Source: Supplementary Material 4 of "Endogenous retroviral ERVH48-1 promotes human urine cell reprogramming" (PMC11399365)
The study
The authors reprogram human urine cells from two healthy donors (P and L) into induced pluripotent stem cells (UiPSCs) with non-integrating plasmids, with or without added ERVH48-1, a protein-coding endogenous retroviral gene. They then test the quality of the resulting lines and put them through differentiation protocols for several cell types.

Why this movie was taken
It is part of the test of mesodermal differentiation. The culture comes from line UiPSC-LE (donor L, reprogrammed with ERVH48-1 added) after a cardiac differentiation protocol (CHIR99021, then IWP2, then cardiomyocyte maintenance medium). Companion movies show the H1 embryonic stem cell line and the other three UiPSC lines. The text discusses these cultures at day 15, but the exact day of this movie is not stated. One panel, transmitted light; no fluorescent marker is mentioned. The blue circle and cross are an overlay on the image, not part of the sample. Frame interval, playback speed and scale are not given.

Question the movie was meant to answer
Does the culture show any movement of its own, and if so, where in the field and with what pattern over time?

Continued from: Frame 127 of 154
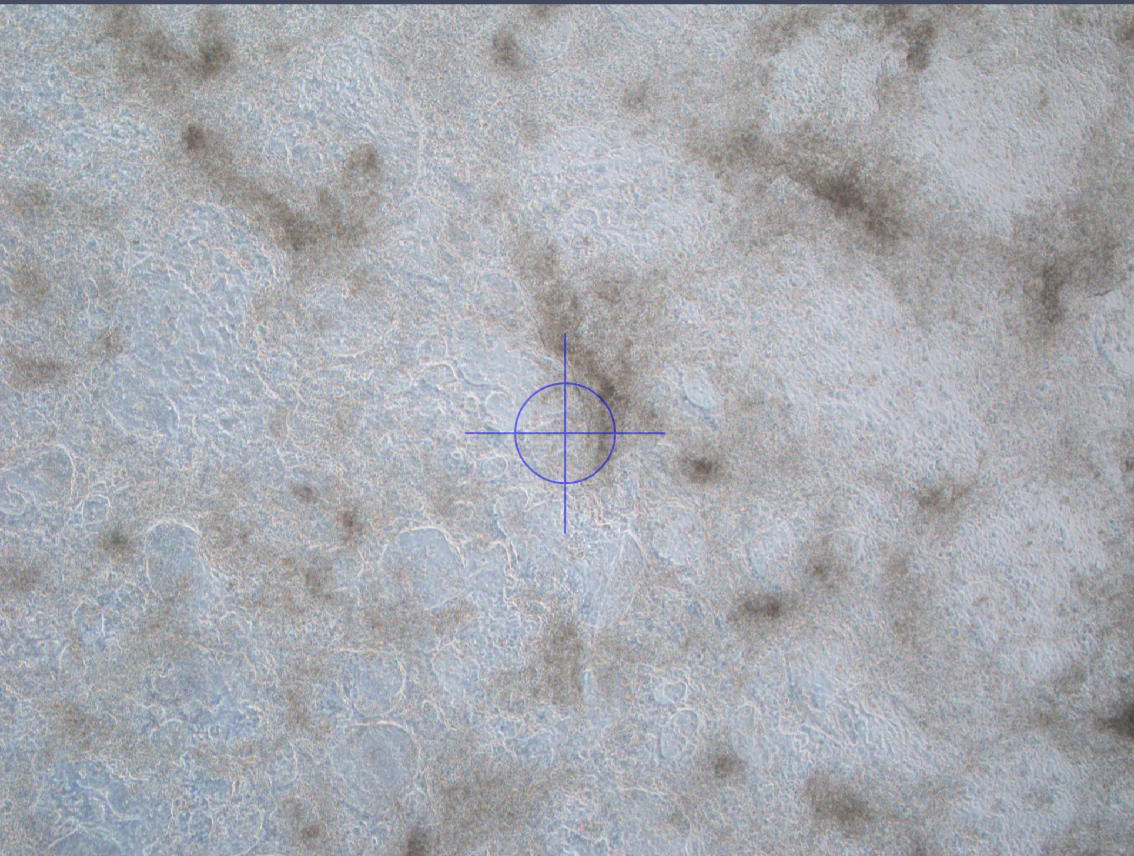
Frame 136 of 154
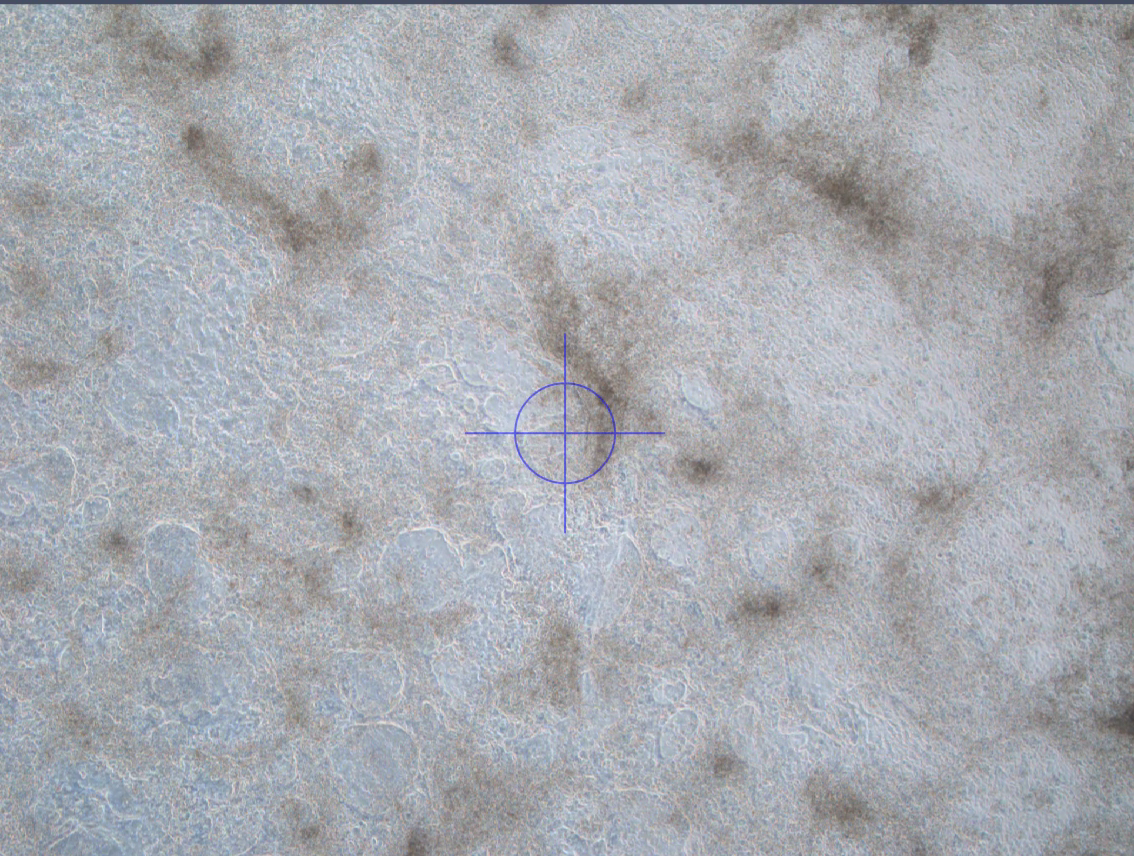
The sheet contracts a sixth time, again strongly in both regions. The tissue beyond the upper-right ridge moves outward from about frame 130 and is half-way displaced near frame 132. The tissue below the cross follows near frame 134, pulled toward the dark patch, and the central ridge, the pale oval and the small clump are carried with it a frame or so later. The pull comes about 23 frames after the fifth beat. The rounded borders across the cross shift slightly as the contraction begins.

The upper-right lead is back to one or two frames and its displacement is nearly as large as in the first two beats. Starting from full relaxation, its cardiomyocytes probably released a normal amount of calcium and shortened together. The earlier weak and early beats on that side therefore look like a temporary loss of synchrony rather than a lasting failure of those cells.

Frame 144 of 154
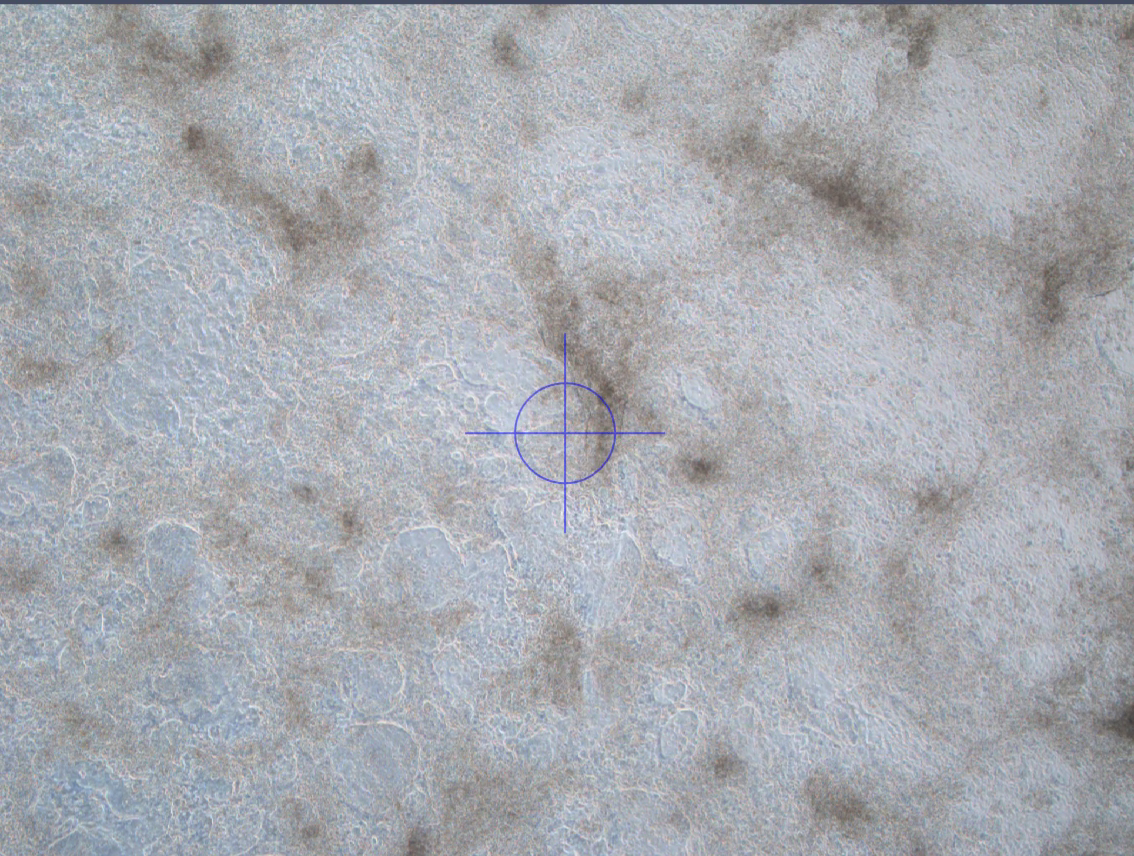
The sixth beat peaks and relaxes. The tissue below the cross stays at full displacement through about frame 140, then slides back, half-way by frame 143. The central ridge and the small clump follow, and the pale oval is still partly displaced at frame 144. The tissue beyond the upper-right ridge lets go, and the ridge itself swings toward the central ridge.

This late inward movement has now come with every relaxation, near frames 24, 48, 72, 96, 120 and 144. It follows the central pull by about eight frames, so it belongs to the beat cycle. The ridge is probably drawn inward as the pull beyond it ends while the tissue between the ridges is still under tension, although slow excitation of its own cardiomyocytes would give the same delay. Calcium imaging would distinguish passive drag from late contraction.

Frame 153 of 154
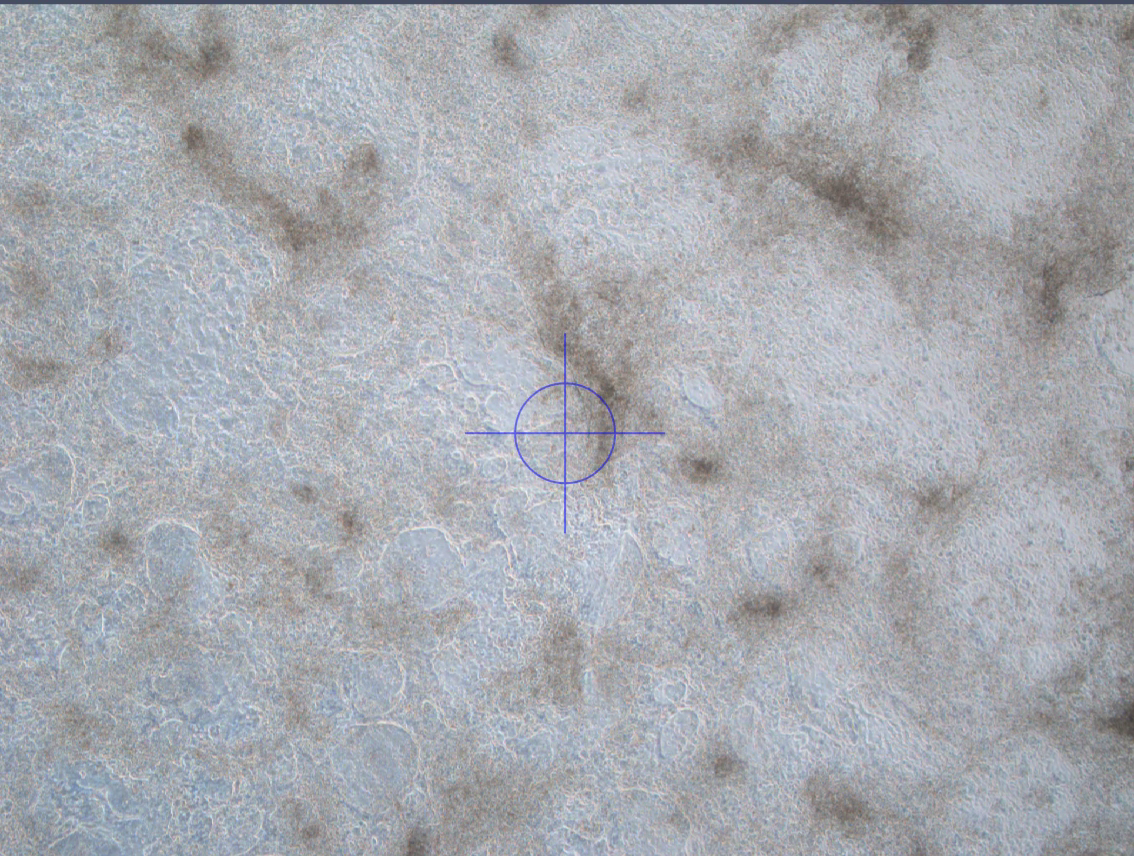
The sheet finishes its sixth relaxation and comes to rest. By about frames 150–153 the pale oval, the small clump and the tissue around the cross have returned to their resting positions. The tissue beyond the upper-right ridge has also returned. The ridge itself moves back out and by frame 153 is passing its resting position, away from the central ridge.

Cardiomyocytes around the cross are probably relaxed, with calcium low, before the next spontaneous depolarisation. The outward movement of the upper-right ridge at this phase has preceded earlier contractions, so another may be starting. Over the movie the sheet has contracted and relaxed six times at nearly even intervals of 23 to 25 frames. Movement is largest around the dark patch below the cross and beyond the upper-right ridge and small elsewhere, which would fit contractile cells clustered at these sites within a sheet of mostly passive tissue. The rate in beats per minute stays unknown without a frame interval.

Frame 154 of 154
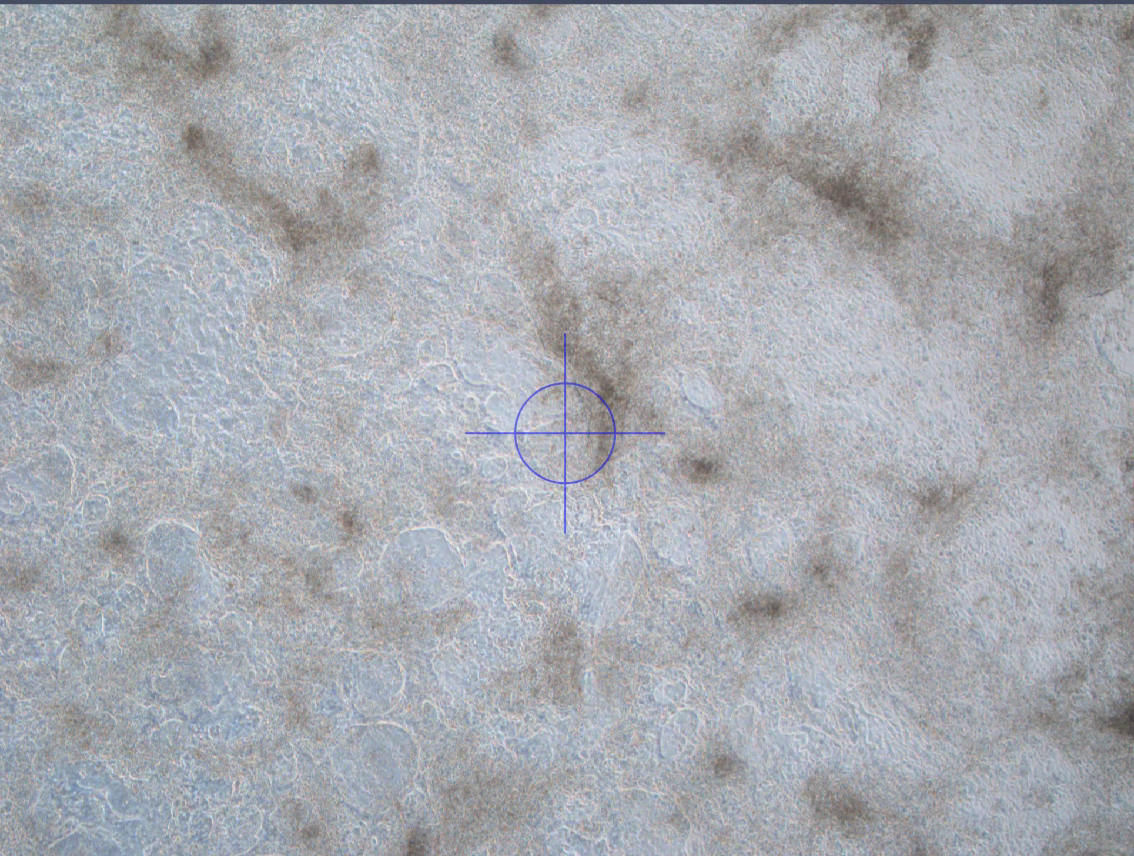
The movie ends with the centre of the sheet at rest and the upper-right side probably starting a seventh contraction. In this single step the upper-right ridge and the tissue beyond it move a little further away from the central ridge, as they did when earlier beats began. The pale oval, the small clump and the tissue below the cross do not follow yet.

One step is too short to prove a contraction, but its place in the cycle, about 24 frames after the previous one began, makes it likely. The upper-right cells would again be leading the centre by a few frames. A calcium or voltage reporter would show whether excitation really starts on that side, and troponin staining would show which tissue holds the heart muscle cells.

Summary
The culture is a confluent, uneven sheet made from reprogrammed urine cells by Wnt activation, then Wnt inhibition, and it beats by itself. It contracts and relaxes six times in 154 frames. In the tissue below the cross, contractions pass half-way near frames 14, 38, 62, 87, 111 and 134, so they are 23 to 25 frames apart. Each is a quick pull, a short hold and a slower return to the same resting position. The central ridge, the pale oval and the small clump are carried together toward the dark patch below the cross, so their spacing hardly changes. The tissue beyond the upper-right ridge moves the other way, toward the field edge, and the tissue between is stretched. The upper-right ridge swings inward about eight frames after each central pull. This fits coupled cardiomyocytes shortening as calcium rises and lengthening as it is cleared, with passive neighbours dragged along. No migration or remodelling is visible. Movement is small, at most about an eighth of the oval's length.

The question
Yes, the culture moves by itself, and rhythmically. The largest displacements are in two regions: around and below the cross, converging on the edge of the dark patch, and beyond the upper-right ridge. Smaller movement with the same period is found over most of the field, including the rounded borders across the cross, so the rhythm is shared, although much of this may be passive. The layout of movement is nearly identical from beat to beat and reverses during relaxation. Drift of the whole dish is ruled out, because regions move in opposite directions and return. Video compression is an unlikely cause, because companion movies repeat at other intervals: about 20 frames for H1, and about 6 and 18 for two other lines. Frame numbers cannot be converted to seconds, so neither the beating rate nor a comparison of rates between lines can be given. This single movie shows that cells of this line can form a beating culture; it does not test the effect of ERVH48-1.

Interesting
First, the upper-right region varies while the centre stays regular. In the third beat it moves less than half as far as in the first two, then it starts early and slowly near frame 75 while the centre is at rest. It realigns by the sixth beat. Confidence in the movement is high, in its cause low. Weak gap-junction coupling, incomplete calcium recovery or cells outside the field could explain it; calcium or voltage imaging over a wider field would separate these.

Second, the upper-right side usually moves one to five frames before the centre. Confidence is moderate, since repeated and dropped frames blur the timing. This may reflect the route of excitation, but in hiPSC-cardiomyocyte sheets contraction starts at several sites and need not follow the order of excitation, and part of a sheet may be passively stretched (PMC7511828). Local pacing with voltage imaging would test it.

Third, movement converges beside the dark patch below the cross rather than on the central ridge, which is carried along. Dense tissue is therefore not a reliable sign of where the force arises. Confidence is moderate, since displacement is not force. Troponin T staining and traction measurements, with blebbistatin as a control, would test it.

